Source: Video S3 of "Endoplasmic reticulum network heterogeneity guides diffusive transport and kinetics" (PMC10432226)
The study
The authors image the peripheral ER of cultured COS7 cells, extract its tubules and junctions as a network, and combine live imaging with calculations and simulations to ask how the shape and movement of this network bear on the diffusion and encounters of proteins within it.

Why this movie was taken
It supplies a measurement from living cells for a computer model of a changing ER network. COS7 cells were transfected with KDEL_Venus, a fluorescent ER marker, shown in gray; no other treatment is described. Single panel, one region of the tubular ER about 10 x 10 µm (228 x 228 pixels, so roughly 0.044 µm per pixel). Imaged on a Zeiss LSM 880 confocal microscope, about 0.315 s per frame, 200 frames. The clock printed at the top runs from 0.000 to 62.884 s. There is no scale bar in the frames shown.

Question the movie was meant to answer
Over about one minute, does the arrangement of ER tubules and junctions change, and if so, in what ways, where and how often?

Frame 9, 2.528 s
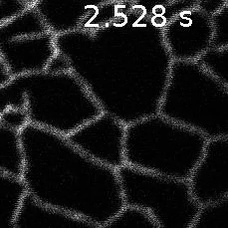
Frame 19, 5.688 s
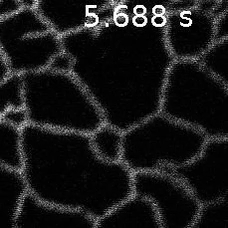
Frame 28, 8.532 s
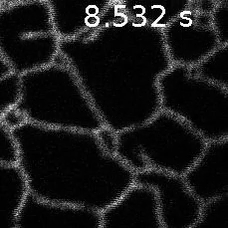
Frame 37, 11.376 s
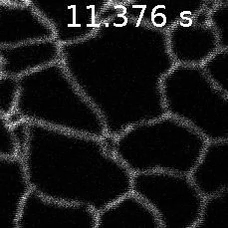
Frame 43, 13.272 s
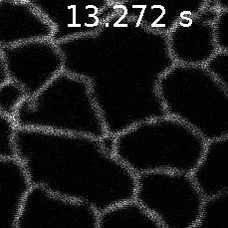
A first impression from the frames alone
Sprouts repeatedly use one corridor, perhaps a durable microtubule track. Seen: tubules extend along or close to this corridor at about 2-5 s, 10-12 s, 39-42 s and 58-62 s, although the local tubules are rearranged in between. At 58.5 s two sprouts above and below a small loop are nearly collinear. Inference: one long-lived microtubule or bundle may guide separate growth events, so new links would not be randomly placed and the same polygons would be recut repeatedly.

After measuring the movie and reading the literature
Some ER sprouts share one straight line
In one cell filmed for one minute, four of eleven sprouts in one area of the endoplasmic reticulum grew along nearly the same straight line at different times, but chance combined with a shared direction could explain this and no underlying track was imaged.

No microtubule was imaged, there is one cell, and a chance test that keeps sprout directions gives only marginal support, so the proposed durable track cannot be decided from this movie.

New ER tubules are thought to be pulled out mainly along microtubules. If a microtubule outlasts the ER around it, successive sprouts should retrace one line, and the first reader proposed this for the left side of this one-minute COS7 movie.

What is seen is narrower than the claim. Of eleven left-region sprouts that I listed by eye, four lie on one near-vertical line about 1.1 µm from the left edge: two growing up at 2-3.5 s and 11-12 s, two growing down at 48.7-49.6 s and 58.5-61.6 s. A straight line fits their centrelines with 0.09 µm rms and 0.2 µm maximum deviation, against a tubule width of 0.35 µm. The first two are collinear rather than superposed. The other seven are off the line. They include the reader's 40 s sprout, which strays by up to about 1 µm, and the upper sprout of the 58.5 s pair. Splices, saturation and sideways drift do not explain the alignment.

Chance depends on the assumptions. Rough first tests gave about 0.001 with random directions and 0.02-0.04 with directions kept. With corrected positions, four in one strip occurs in 0.3%, 0.8% and 7% of random-direction simulations for strips 7, 9 and 12 px wide, and in 0.5-1.4%, 4-5% and 15-26% when directions are kept. The fourth sprout, which I found after the line was drawn, is weak confirmation: with directions kept, some sprout would join that strip about a third of the time.

A shared microtubule or bundle (about 40%) and a local hot spot with a shared direction (about 40%) are equally good accounts. Growth in both directions would need opposing motors or a mixed-polarity bundle. Opposing ER motors are documented. Acetylation, microtubule lifetime and polygon recutting were not tested.

The source paper counts growth events in this movie and spawns model tubes uniformly along edges. Figs. 1-3 and the supplement searches show no reuse of paths. The two other movies opened cannot test it. The nearest paper I opened, the review PMC8472773, covers the mechanism. Friedman 2010, cited by the source, could not be opened and may already report repeated sliding. What remains is a small new case of a known kind, worth testing with labelled microtubules in many cells.

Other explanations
1. Regional hot spot plus shared direction, about 40%. The left region sprouts often and many of its sprouts are near vertical. For: keeping directions gives four in a strip in 4-5% (9 px) and 15-26% (12 px), and three in a 9 px strip in 47-56%. A tubule at y 148-158 stays close to the corridor throughout. Against: 0.5-1.4% at the narrowest strip (7 px), and the direction-kept null partly builds a common track into itself.
2. Several parallel tracks in one zone, about 13%. For: C and the f120 stub lie on a second path 0.4-1.2 µm away; growth is in both directions. Against: the tight fit of the four. Light microscopy cannot separate one filament from close neighbours.
3. Peeling of an existing tubule, about 5% as a general account, mainly B. For: B appears beside an older tubule at f35-37 and is gone by f40. Against: A, D and E have free tips that advance from frame to frame.
4. Artefact, under 2%.
Direct motors, hitchhiking on an organelle and attachment to a growing microtubule tip are all compatible with a track and cannot be told apart with an ER-only label.

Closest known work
Nearest opened: PMC8472773 (review). Same: ER tubules slide on microtubules by kinesin-1 and dynein, hitchhike on organelles or follow growing tips; about half of rapid movements in VERO cells were inward and dynein-driven. Differs: no reuse of one line by successive sprouts in the passages read. Left as new: only a count of four aligned sprouts in one cell.
PMC8732269 (opened): cites Friedman 2010 for tubular ER moving selectively along acetylated microtubules; not a count of repeated growth on one path.
PMC8355327 (opened) and PMC11318672 (opened): ER tubule dynamics, and mitochondria hitchhiking with ER; no reuse in the passages read.
Friedman et al. 2010, PMC2922647: could not be opened. It may already describe repeated sliding on one microtubule, so novelty is not settled.
PMC7090928: search abstract only; tubule pulling by motors and microtubule tips.

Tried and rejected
Skeleton end-point tracking found some free tips but also many noise ends; not used for statistics. A second strip (M2, M3, M4) reported by the null script was rejected because closer views show different bases and paths, and my listed M3 position was 15-20 px off. I therefore reran the left-region null with corrected positions, which weakened the result. Right-hand sprouts at f81, f124 and f160 start from one tubule but at different points or angles. C was excluded from the line. Treating E as independent confirmation was rejected. mmc2 could not decide.

